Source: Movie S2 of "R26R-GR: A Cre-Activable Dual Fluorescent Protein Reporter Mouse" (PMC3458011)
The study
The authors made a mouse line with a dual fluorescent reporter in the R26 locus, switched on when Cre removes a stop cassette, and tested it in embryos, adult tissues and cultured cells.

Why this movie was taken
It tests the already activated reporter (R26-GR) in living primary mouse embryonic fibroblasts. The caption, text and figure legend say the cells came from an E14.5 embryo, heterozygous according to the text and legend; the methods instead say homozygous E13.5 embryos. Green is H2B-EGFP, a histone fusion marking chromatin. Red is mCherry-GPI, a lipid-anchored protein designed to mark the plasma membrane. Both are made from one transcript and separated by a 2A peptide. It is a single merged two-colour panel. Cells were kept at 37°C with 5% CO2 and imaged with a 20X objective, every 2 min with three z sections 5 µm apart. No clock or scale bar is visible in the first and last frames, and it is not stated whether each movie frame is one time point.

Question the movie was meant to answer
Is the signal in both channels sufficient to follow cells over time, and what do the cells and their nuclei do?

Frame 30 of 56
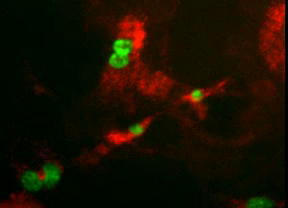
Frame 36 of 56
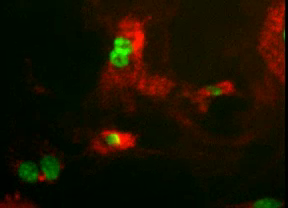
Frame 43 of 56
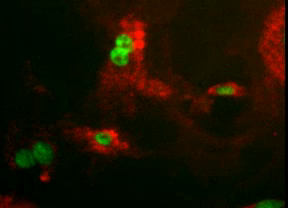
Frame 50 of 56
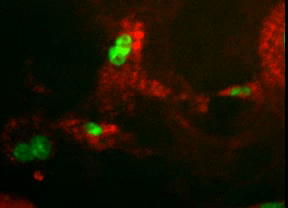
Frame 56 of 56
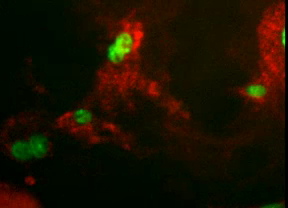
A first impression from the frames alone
Nuclear shape recovers when a cell-to-cell tether appears to release. Seen: this daughter's nucleus is long, narrow and often two-lobed while the cell tapers back toward the patch (clear in frames 45-51). Between frames 52 and 54 the patch recoils toward the upper cell, the tail shortens, and the nucleus becomes a smooth, brighter oval. Inference: pulling force along the cell may have been deforming a young post-mitotic nucleus, which then recovered elastically within minutes. Freshly reassembled nuclei are probably soft because the lamina is still maturing, so the movie may be an accidental release experiment. A change of nuclear depth could account for part of the brightening, but not easily for the patch recoiling at the same moment.

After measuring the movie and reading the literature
Stretched young nucleus rounds as tether gives way
In one mouse fibroblast filmed about an hour after it was born by division, a thin thread to neighbouring material gave way between two frames, and in that same interval the rear of its stretched nucleus jumped forward and the nucleus became oval, although it had already begun to widen and another lost strand in the film had the opposite result.

The limits come first. This is one cell, one event, in one movie; tension was not measured, no tether was cut, and depth was not resolved. The only within-movie repeat test went against a general rule.

After division, the right-hand daughter crawls away with a narrow tail pointing back to a red patch beside a neighbouring cell. Its nucleus lengthens, reaching an aspect ratio of 3.3 at frame 50, with two lobes.

The release itself is seen. A faint membrane ridge spans the gap and thins through frame 52; at 53 it is gone. In that step the patch, still for five frames, springs 14 pixels (about 12 µm) away, and the tail tip moves 8 pixels the other way. The nuclear rear jumps 8 pixels while the front advances 3, and the aspect ratio falls from 2.25 to 1.37. This is the largest of 26 shape steps measured for this nucleus. Other cells and the background do nothing unusual, and it is not a compression keyframe, so missing time or a splice is not the cause.

Cause is only partly supported. Opposed recoil implies a link under tension. The rear-edge jump implies that nucleus and tail were coupled. But rounding had started: about half of the aspect-ratio fall came while the thread was still visible. When the strand between the daughters vanished at frames 31-32, this nucleus elongated instead, so 1 of 2 strand losses coincided with rounding. That earlier nucleus was round, so it is an imperfect control. The sister rounded at 53-56 with no visible break. Two lobes already occurred at 34-36. Green signal kept rising after release, so depth or focus was changing. Tail tip and nuclear rear moved equally, which suits a boundary carrying the nucleus as well as elastic recoil. Softness and lamina state are untested.

The source paper uses the movie only to show adequate signal, and Fig. 5 ends about 42 min earlier. Abrupt fibroblast tail retraction is known (PMC10881163). Nuclear rounding with a forward surge is known at pore exit, where dependence on rear detachment was left open (PMC6627020). The nearest opened paper, PMC8730821, ties fibroblast nuclear shape to moving boundaries and disputes stored elastic energy. A closer precedent is recalled but could not be opened.

Verdict: a clearly timed single example of tail release with coupled nuclear reshaping; a new case of a known kind.

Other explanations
1. Change of depth or tilt as the nucleus reaches the large neighbour (about 20% as main cause; likely a contributor). For: green signal rises about 50% over frames 52-56, with red bleed-through small and constant (G about 20 where R about 128); how the three z sections were merged is not stated. Against: the rear-edge jump coincides with the recoil, and signal kept rising while AR stayed at 1.4-1.5.

2. Viscous shaping by the retracting rear boundary, with no stored elastic energy (a mechanism inside the best explanation, about as likely as elastic recoil). For: nuclear rear and tail tip both moved 8 px with constant spacing; PMC8730821 predicts that nuclear shape follows moving boundaries. Against: nothing here distinguishes it.

3. Coincidence with normal early-G1 rounding (about 13%). For: widening from frame 50; sister rounds at 53-56. Against: the step at 53 is the largest of 26 and coincides with recoil, while the sister's largest valid step is -0.31.

4. Frame drop, splice or compression artefact (under 2%). Against: other cells unaffected, 53 is not a keyframe jump.

5. The patch is the daughter's own left-behind foot, not the neighbour's (about 40%; affects only the cell-to-cell label, so is separate from the above). For: continuous with the daughter in frames 30-41. Against: it joins the neighbour's arm after recoil, and a patch there predates division.

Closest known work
Nearest opened: PMC8730821 (passages read), a perspective on fibroblast nuclei changing shape with moving cell boundaries. Same: an elongated fibroblast nucleus becomes rounder as the cell boundary moves. Different: it argues that nuclei store no elastic shape energy (no relaxation after removing the cell body or cutting stress fibres), so it contests the elastic reading and offers a viscous one.

PMC6627020 (passages read): HT1080 nuclei round and surge forward at release from 3D pores (recoil), more in stiff G1 nuclei; dependence on rear-end detachment is left to be tested. Same: forward surge with rounding. Different: confinement rather than a tether. Its stiff-G1 result sits uneasily with a soft young nucleus, but does not isolate the first hour.

PMC10881163 (passages read): fibroblast tail retraction is abrupt and often appears passive, by release of adhesions. Same: the retraction. Different: no nuclear shape in the passages read.

What is left as new: one time-matched example, about an hour after division. Lead from memory, unverified: Wu et al., Biophys J 2014, trailing-edge detachment and microneedle pulling move and deform the fibroblast nucleus. Searches did not return it and the id I tried was unavailable; if recalled correctly it is the closest precedent and removes most novelty.

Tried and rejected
Dropped frames or global refocus at 52-53: rejected. Keyframe artefact: rejected. Threshold artefact: AR fall holds at several fractional and three fixed thresholds. Bleed-through as cause of brightening: small and constant. An apparent sister jump at 53 (AR 1.21 to 2.03) was a half-maximum threshold artefact; lower thresholds and images show a smoother course. A tracker value of 4.35 for the sister at frame 31, and the step after it, is a start-up segmentation error and was discarded. Strand loss at 31-32 as a repeat: failed, opposite response. Lower-left cell as a further release case (bead left behind, frames 36-45): not usable; the bead separates gradually, two touching nuclei merge in segmentation. Two lobes as a signature of this tension: weak, already seen at 34-36.

